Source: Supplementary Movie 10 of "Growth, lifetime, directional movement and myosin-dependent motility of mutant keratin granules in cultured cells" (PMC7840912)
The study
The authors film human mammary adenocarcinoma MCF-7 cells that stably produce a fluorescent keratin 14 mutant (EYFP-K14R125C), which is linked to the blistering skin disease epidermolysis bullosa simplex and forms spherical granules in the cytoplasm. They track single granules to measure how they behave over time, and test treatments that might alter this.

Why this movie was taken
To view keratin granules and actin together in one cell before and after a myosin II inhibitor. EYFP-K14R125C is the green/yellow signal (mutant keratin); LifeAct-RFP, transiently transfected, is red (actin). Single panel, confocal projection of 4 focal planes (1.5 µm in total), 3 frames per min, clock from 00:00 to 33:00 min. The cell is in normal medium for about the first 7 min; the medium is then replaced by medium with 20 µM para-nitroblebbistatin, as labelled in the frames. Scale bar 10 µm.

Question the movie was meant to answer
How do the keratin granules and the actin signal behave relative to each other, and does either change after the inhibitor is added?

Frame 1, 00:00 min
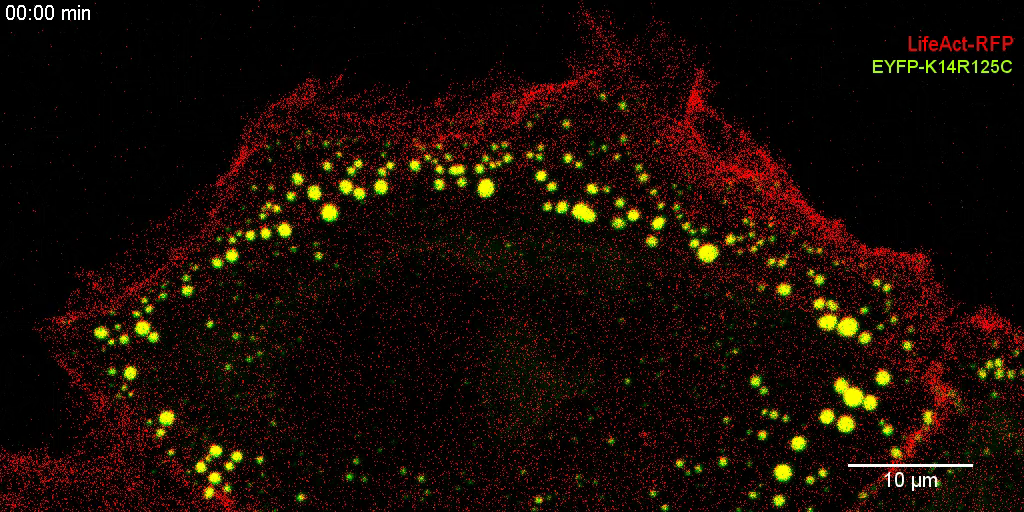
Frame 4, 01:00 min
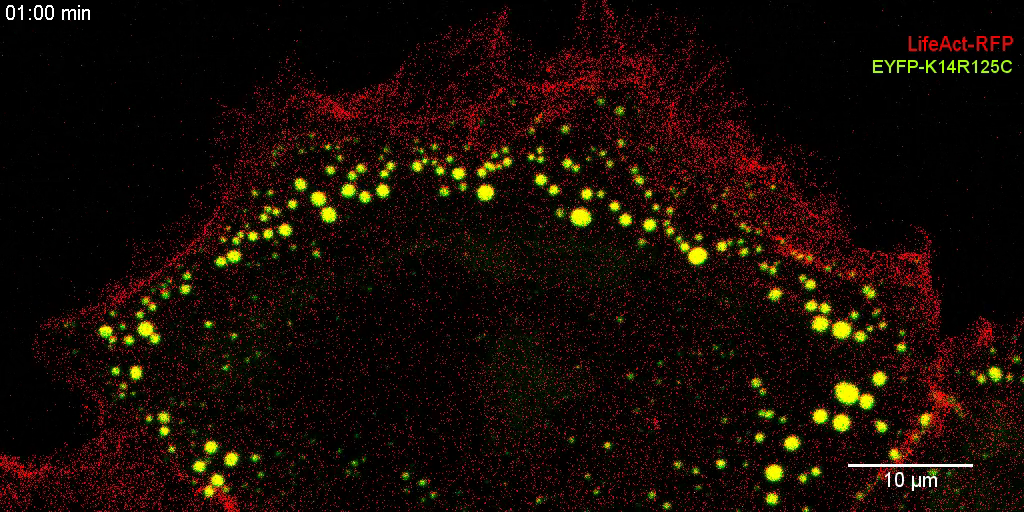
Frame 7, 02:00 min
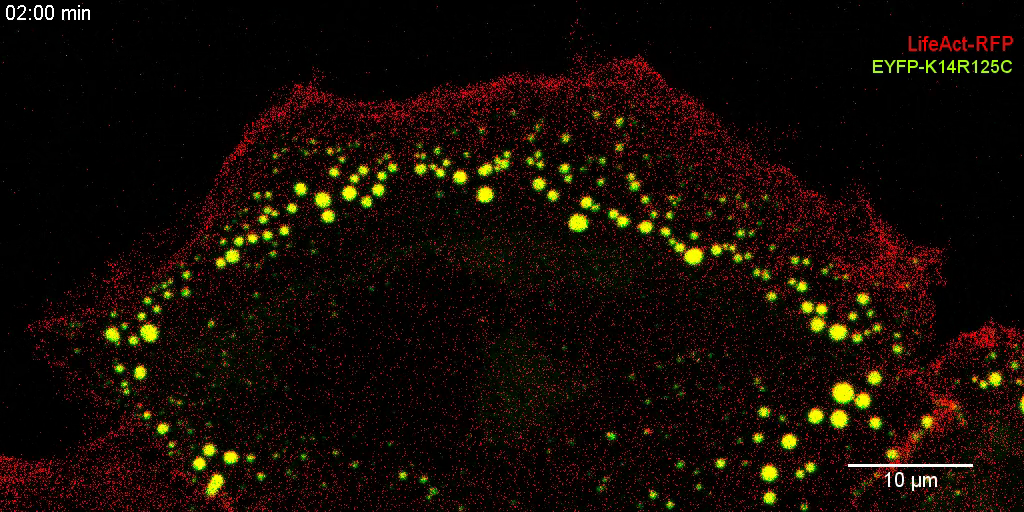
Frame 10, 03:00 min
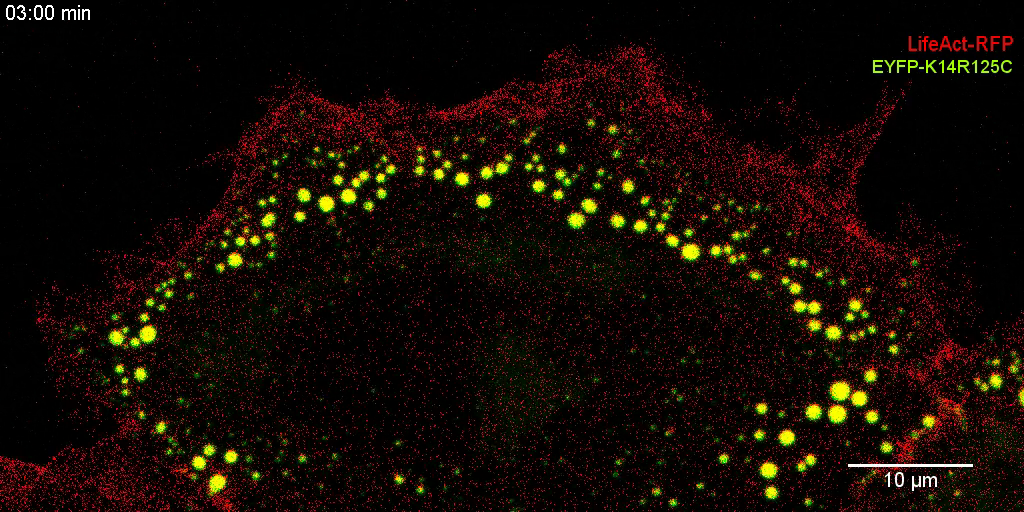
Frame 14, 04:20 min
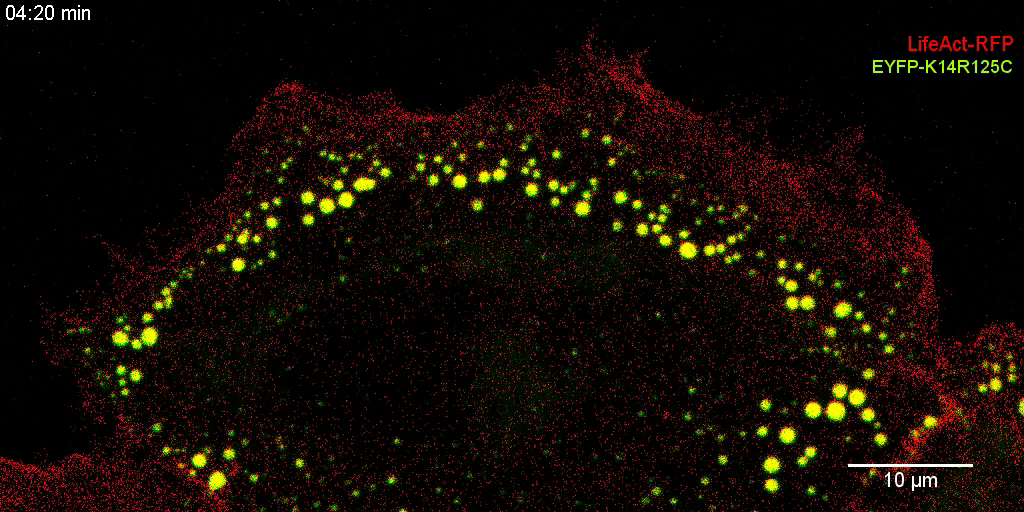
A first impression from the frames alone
The arc keeps a sharp inner edge at a nearly fixed place while granules pass through it, as if a spatial switch dissolves them. Seen: granules drift inward for 33 min, yet the arc stays near its original place. Its inner edge is a fairly smooth row of large bodies, and few bright granules lie beyond it. Large inner granules slow, shrink over about two to four minutes and vanish beside bright neighbours, before and after the inhibitor. Known: earlier mutant keratin work describes particles moving inward and disappearing near the inner network. Inference: loss depends on reaching a place (a kinase or phosphatase zone, or contact with an inner keratin or actin structure) more than on size. Loss continues although transport is about a third slower, so the rate of loss may be set by arrival. Exit from the 1.5-µm slab where the cell thickens is the main alternative.

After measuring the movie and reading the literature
Keratin granules dissolve on reaching an inner zone
In three tracked cells, mutant keratin granules flow inward and fade over two to three minutes in a band inside the cell edge, and where a granule is predicts the start of fading better than its age or brightness, but the source paper already describes this disappearance zone.

Mutant keratin granules are born near the cell edge, ride inward and grow. The first reader saw that their arc nevertheless stays put and proposed that reaching a place triggers dissolution.

What could not be tested comes first. There is no full-depth stack and no kinase or phosphatase treatment, so slab exit is not excluded and no cause is shown. The test by birth position favours place in one of three cells.

The observation holds. Granules move inward. After correcting a field jump at the medium change, the inner edge stays within about 1 µm for 33 minutes, while median advance falls from 364 to 200-255 nm/min. Of 272 bright tracks, 99 fade, over about two to three minutes, before and after the drug; 100 end abruptly, so mergers may account for many losses. The edge is a gradient 2-4 µm wide.

The ring is present in three of three other movies, but its edge is not fixed in the two I measured: it creeps inward in Movie 1 and moves outward after the inhibitor in Movie 7, where the paper describes flattening under the drug.

Depth is the best single predictor of fade start in three of three tracked cells, 759 fades, and age adds little. Onset depth varies less than shuffled ages would give in three of three, clearly in Movie 1 (0.75 against 2.29 µm) and barely in the main movie. Against this, birth depth predicts onset depth in the main movie and Movie 7, brightness and speed carry some information of their own, and onset shifts outward after the drug in both inhibitor cells, as a timer would also predict. So 'place more than age' is supported in these cells, while 'fixed place' and 'switch' are too strong.

Fading granules are dimmer and broader than growing ones of equal light, which fits defocus or loosening. The same fade time in thicker stacks speaks against exit as the main cause. Contact with an inner keratin structure is open: the network lies 9 µm away in Movie 7, but a pale ring lies just inside the arc in Movie 1. The actin drop at the zone is only a correlation.

The source paper states that granules disappear at a distinct transition zone at the lamellum border, plots it (Figs 3C, 4D) and discusses it. A modelling paper has particles disassembling on the way to the nucleus. The finding is real but published; only the predictor comparison is added.

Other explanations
1. Exit from the imaged slab: about 15% as main cause, partial share not excluded. For: the paper puts the zone where the cell thickens; fading granules are dimmer and broader than growing ones of equal light in main (2,000-4,000 units: peak 69 vs 89; ring/peak 0.27 vs 0.16), and likewise at low light in Movie 1 (0.11 vs 0.01) and Movie 7 (0.05 vs 0.02). Against: same fade time in the 3.44-µm stack of Movie 7 (2.0 and 2.3 min) and in Movie 1, whose planes cover most of the signal (2.3 min).
2. Age timer: about 5%. Against: checks. For: outward onset shift with slower transport.
3. Size threshold: about 5% as main cause, likely co-factor. For: intensity effect in 2 of 3 cells. Against: brighter granules fade deeper (rho 0.38, 0.40 in Movies 1, 7; 0.14, p = 0.15 in main).
4. Contact with an inner keratin structure: not excluded. In Movie 7 the filament network lies a median 9.3 µm farther in, but its outline correlates with onset radius across sectors (rho 0.73; Movie 1 rho 0.62 with an unreliable boundary). In Movie 1 a pale keratin ring lies just inside the granule ring by eye, and main has a faint haze inside the arc, so the Movie 7 gap cannot be extended to them.
5. Actin change: LifeAct reaches its interior plateau near depth +1 µm; correlation only, one cell.
6. Distance from the margin: 53 vs 77 for fixed depth, both together 83; the red margin is noisy and red declines.
7. Arrival-limited loss rate: not tested; 24, 27, 28, 20 fade starts in 22, 22, 25, 30 frames, that is about 3.3, 3.7, 3.4, 2.0 per min, with merges unseparated.
8. Field jump: real, corrected, does not make the arc.

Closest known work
PMC7840912 (source, opened): same zone, plotted and interpreted; left as new is only the comparison of position with age and brightness as predictors. PMC7177522 (passages opened): model plus keratinocyte movie of K14 R125P; particles disassemble to soluble keratin as they move toward the nucleus; no single-particle test. PMC4379186 (not opened, search listing only): models of keratin turnover and transport. Earlier Werner and Wöll papers are recalled, not found in checks, and are leads only.

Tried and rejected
Raw-coordinate outward edge shift in the main movie: mostly the field jump. Network distance in Movie 1: boundary jumped between rings (12-24 µm), unused. LifeAct margin distance: noisy. Width test for defocus: fits either defocus or loosening. First Movie 1 run returned nothing, rerun on 120 frames. Selection: tracks of at least 12 frames with bright peaks; born-in-movie granules limited by movie length; Movie 7 has a jump at frames 31-33 that was not corrected in its tracks, about 1 µm, so its before/after depths carry that error in single sectors.

